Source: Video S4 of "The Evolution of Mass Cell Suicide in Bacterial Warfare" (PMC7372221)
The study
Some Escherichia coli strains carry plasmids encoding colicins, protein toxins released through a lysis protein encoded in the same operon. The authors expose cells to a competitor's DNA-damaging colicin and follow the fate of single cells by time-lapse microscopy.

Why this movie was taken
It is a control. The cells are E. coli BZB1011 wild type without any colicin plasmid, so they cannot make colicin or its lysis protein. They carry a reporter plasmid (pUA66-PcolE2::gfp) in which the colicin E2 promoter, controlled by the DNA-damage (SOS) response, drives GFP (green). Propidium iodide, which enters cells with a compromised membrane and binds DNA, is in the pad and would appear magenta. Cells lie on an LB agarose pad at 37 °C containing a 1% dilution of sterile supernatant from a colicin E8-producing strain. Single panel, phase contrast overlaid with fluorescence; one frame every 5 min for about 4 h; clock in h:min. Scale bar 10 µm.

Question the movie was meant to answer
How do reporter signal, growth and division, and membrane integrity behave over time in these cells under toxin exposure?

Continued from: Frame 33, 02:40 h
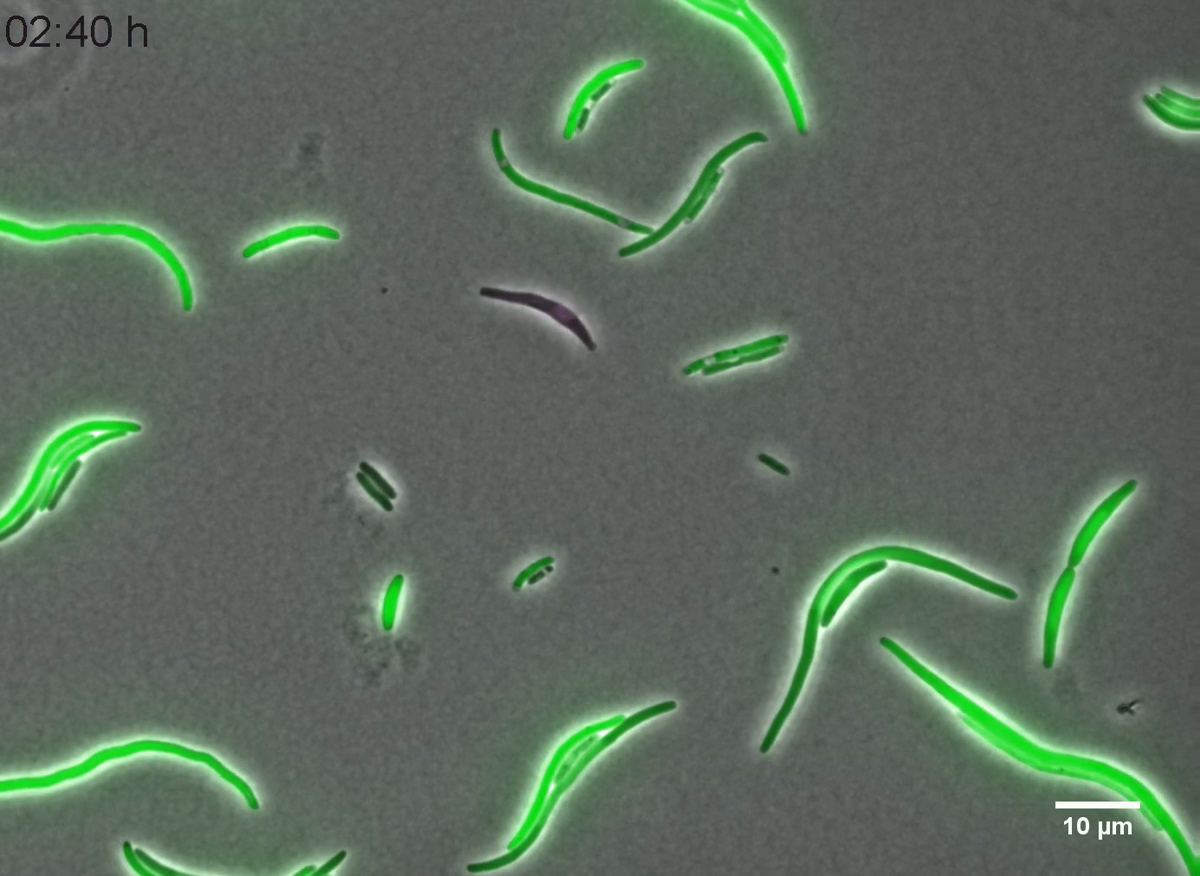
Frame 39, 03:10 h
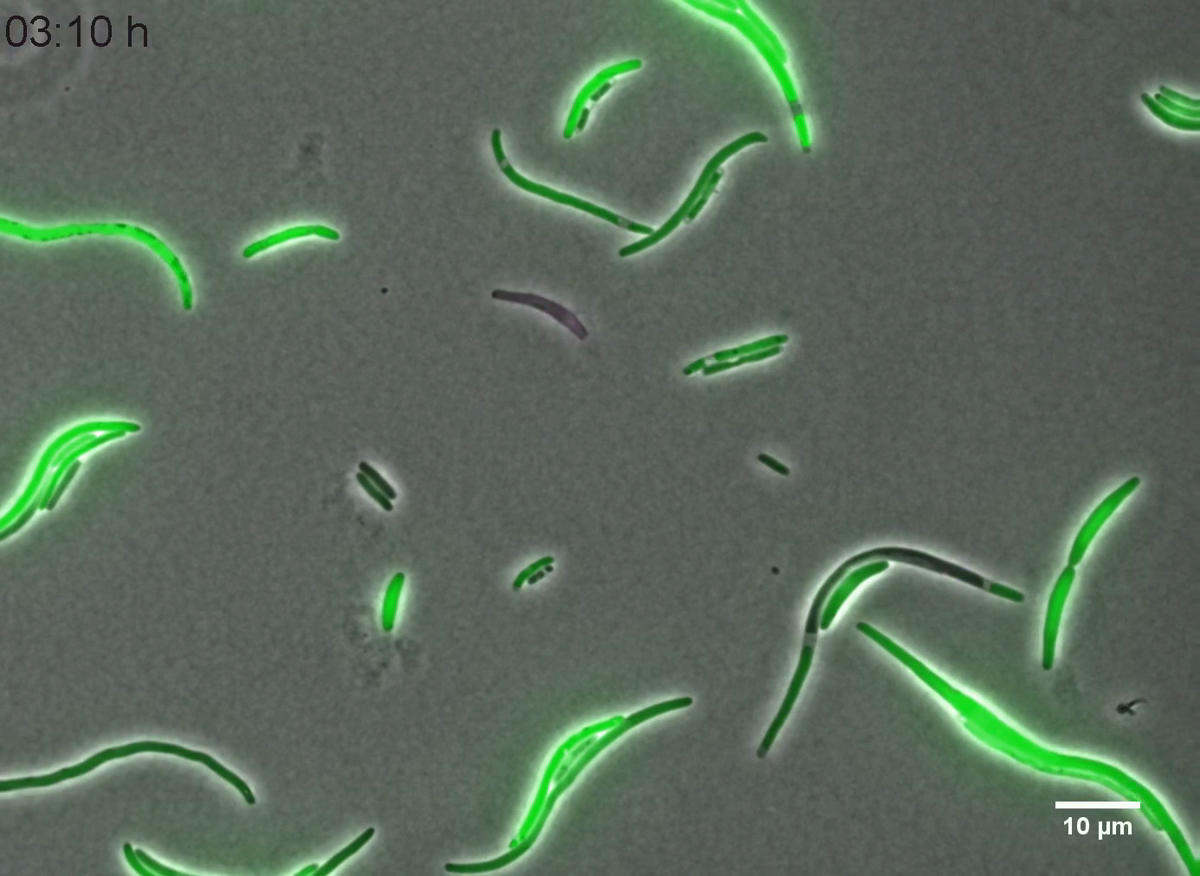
Membrane leakage is spreading. The fast-growing filament beside the short partner reaches about 49 µm by 02:50, stops, and opens two gaps at 02:55. It then shortens slightly, and from 03:00 its middle leaks, losing about nine tenths of its GFP by 03:10. Both ends keep most of theirs, so the gaps separate independently sealed compartments. The cytoplasm has probably pulled apart and its membrane resealed on either side, although hidden septa are possible.

Gaps open in two other bright filaments at almost the same time, 02:50–02:55: near one pole of a top filament, and in both arms of the long filament of the brightest pair. The latter close by 03:10 with no clear GFP loss, so a gap can be reversible cytoplasmic retraction rather than lasting failure. The coincidence hints at a shared trigger such as an osmotic change in the pad, but three cells cannot establish it.

A second filament, near the lower edge, stops growing and loses about two thirds of its GFP evenly from 02:55, without comparable gaps, suggesting slower leakage. Neighbours stay bright, which argues against bleaching. Neither leaking filament shows clear propidium iodide, so absence of dye does not prove an intact barrier; staining may lag, or little DNA may remain to bind.

Another filament turns patchy but retains GFP. The propidium-iodide-positive cell shrinks from about 15 to 12 µm and pales. A few filaments still add about 3–4 µm, undivided.

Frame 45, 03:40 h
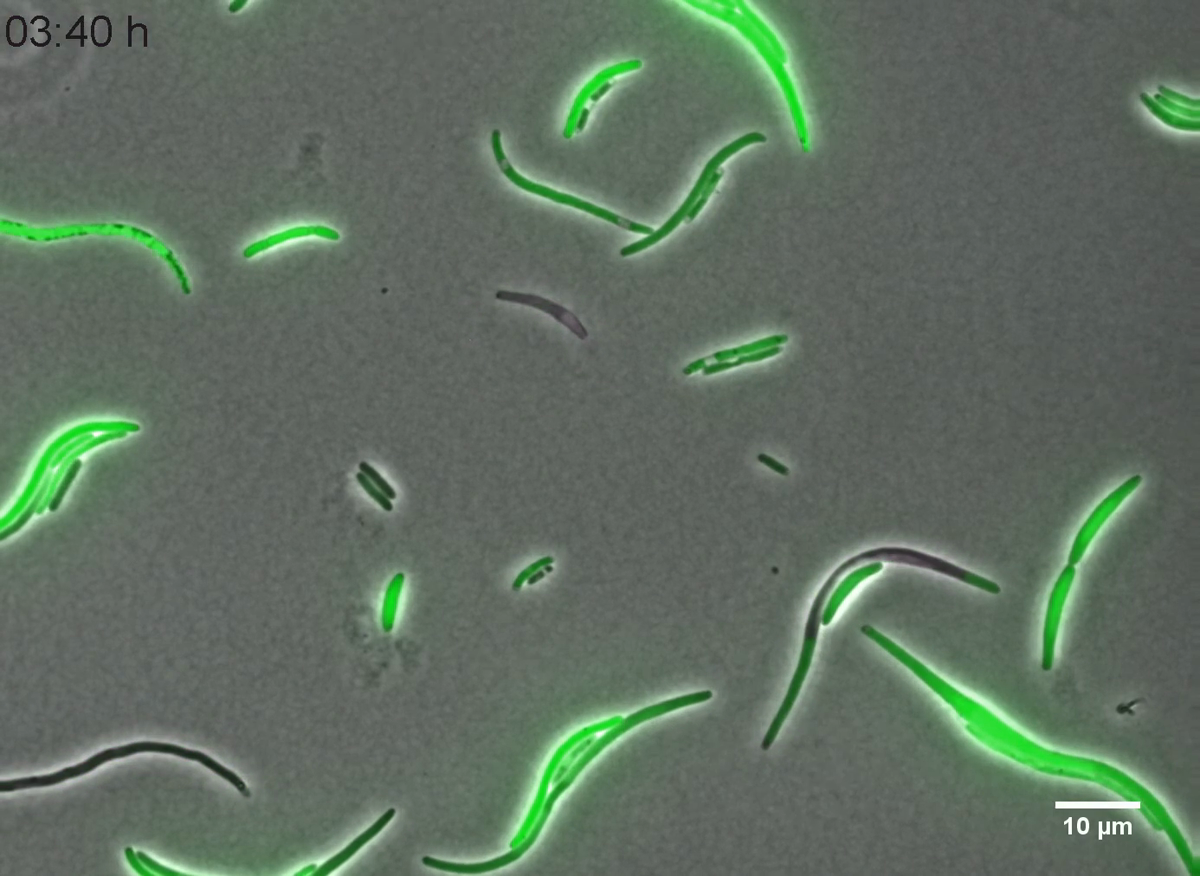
Membrane failure now progresses to dye entry in a second cell. In the filament beside the short partner, the middle, already emptied of GFP, turns weakly propidium iodide-positive by about 03:25–03:30 and a little stronger by 03:40, while both ends keep dimmer GFP and exclude the dye. Staining thus lagged most of the visible GFP loss by about 15–25 minutes. Both pale gaps close together at 03:25 and the filament shortens by roughly 4 µm in all, probably as turgor falls and the envelope contracts around the remaining contents. GFP still stops sharply at the former gaps, so closing them does not rejoin the cytoplasm; a membrane or septum must lie there.

The lower-edge filament loses its remaining GFP by 03:25 without detectable dye, and its cytoplasm then draws back from the free tip, so leakage and staining still do not coincide. The patchy filament shortens by about 2 µm, mostly within one interval by 03:15, and becomes more mottled but keeps GFP, perhaps through cytoplasmic shrinkage or aggregation.

The gap in the top filament disappears by 03:15 without GFP loss, another reversible retraction. Growth persists in a few relatively dim filaments; one gains about 5 µm without visible division.

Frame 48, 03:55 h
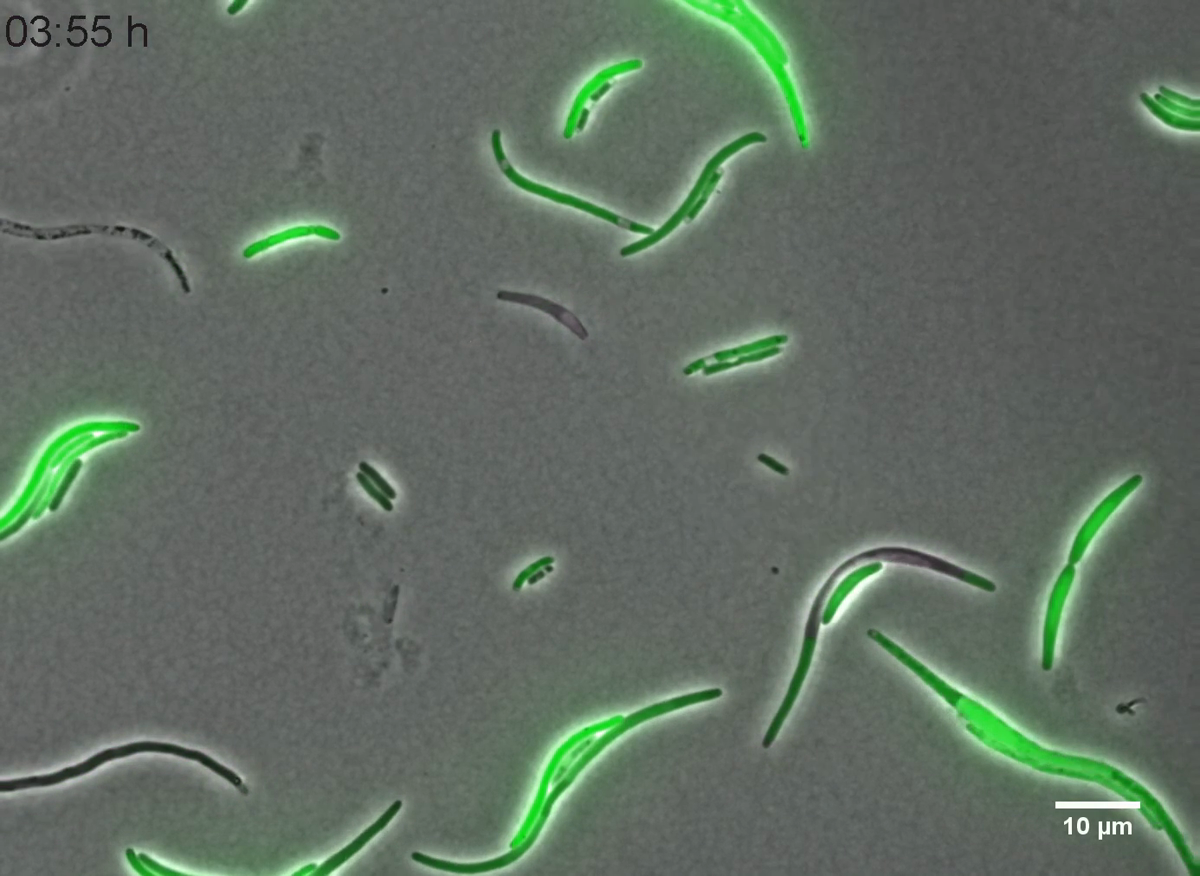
Membrane failure now happens abruptly in two more cells. Between 03:40 and 03:45 the mottled filament loses all visible GFP but keeps its length and dark patches, so soluble protein escaped while condensed material stayed behind. Its mottling therefore preceded rupture. In the same interval a bright, stalled rod of about 7 µm becomes a pale, narrow remnant of about 4–5 µm, closer to outright lysis. With no lysis gene, damage to the envelope or failed wall upkeep is the likely cause, but the trigger is not visible.

Neither becomes detectably propidium iodide-positive by 03:55, perhaps because their DNA was degraded or lost. GFP loss is the more sensitive sign of breach here.

A second filament is now visibly partitioned. In the long filament of the brightest pair, the thin free arm loses about a quarter of its GFP and retracts about 1 µm, while the swollen body joined to it stays bright up to a sharp, rounded edge. That edge lies where a pale gap had opened and closed around 03:00. A membrane or septum there probably lets the arm leak slowly while the body holds its contents and bulges toward it. Many stalled cells still hold GFP, and a few dim filaments still extend by 1–3 µm without visible division.

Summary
Colicin E8, a DNA-cutting toxin, probably enters these unprotected cells. Damage then activates RecA, LexA is cleaved, and the SOS-controlled colicin E2 promoter drives GFP. SulA, another SOS product, probably blocks FtsZ. At 00:00 GFP is weak and uneven, with cells mostly 4–6 µm long. By 00:30 GFP is rising in most cells; some pinched pairs separate, but one pinch stalls at 00:20 and is gone by 02:10. By 01:00 many cells are undivided filaments. Fates then split: some cells arrest while short, others reach 24–30 µm by 01:30, and one about 49 µm by 02:50. Some cells gain phase-light gaps, first at 00:25 and in a long filament at 01:35, yet keep GFP. Membranes fail late. One swollen filament bulges at 02:20, loses GFP by 02:25 and takes up propidium iodide from 02:30. Another loses GFP along its middle by 03:10 and stains weakly from about 03:25. Three more lose their GFP by 03:55, two of them abruptly. Most cells still hold GFP at the end.

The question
Reporter signal rises within 30 min in most cells and persists for hours, though a few short cells stay dim. Growth continues as filamentation in many cells. After early pairs separate I see no new daughters part, although one stalled bright rod forms faint partitions from about 02:00. Most membranes stay sealed: no cell shows propidium iodide before 02:30, and only two stain by 03:55, both weakly. Strong induction without a lysis gene therefore does not cause prompt or general breach. In the paper's companion movie of colicin E2 carriers with the same reporter, by contrast, nearly all cells stain strongly by 01:35. The movie answers clearly for reporter and growth, partly for integrity, because three cells lose GFP without detectable dye (03:25, 03:45). Without unexposed cells it cannot prove that E8 caused these changes.

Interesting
1. Filaments fail by compartments. From 03:10 one lacks GFP in its middle while both ends keep it, and by 03:55 another has a dim arm and a bright, swollen body. In both, the boundary lies where a gap had opened. Partition is clear; hidden septa or resealed membrane could explain it, and the stalled rod's partitions show that late constriction is possible. Test with a membrane dye, FtsZ fusion and photobleaching across the gaps.

2. GFP loss precedes or occurs without propidium iodide staining, by about 15–25 minutes in one filament. Colicin and host nucleases may have removed DNA, or staining may be slow. I am confident in the mismatch, not its cause. Test with a DNA stain or tagged HU and a nuclease-dead E8.

3. Gaps and growth predict fate poorly. One cell gapped at 00:25 keeps GFP to the end. Three bright filaments open gaps together at 02:50–02:55; in two these close by 03:15 with no clear GFP loss at the time, while the third leaks. Gaps may be reversible plasmolysis with a shared osmotic trigger, and filament growth may strain the wall; I am only moderately sure. Test with separate cytoplasmic and membrane markers, osmotic shifts and a *sulA* deletion.

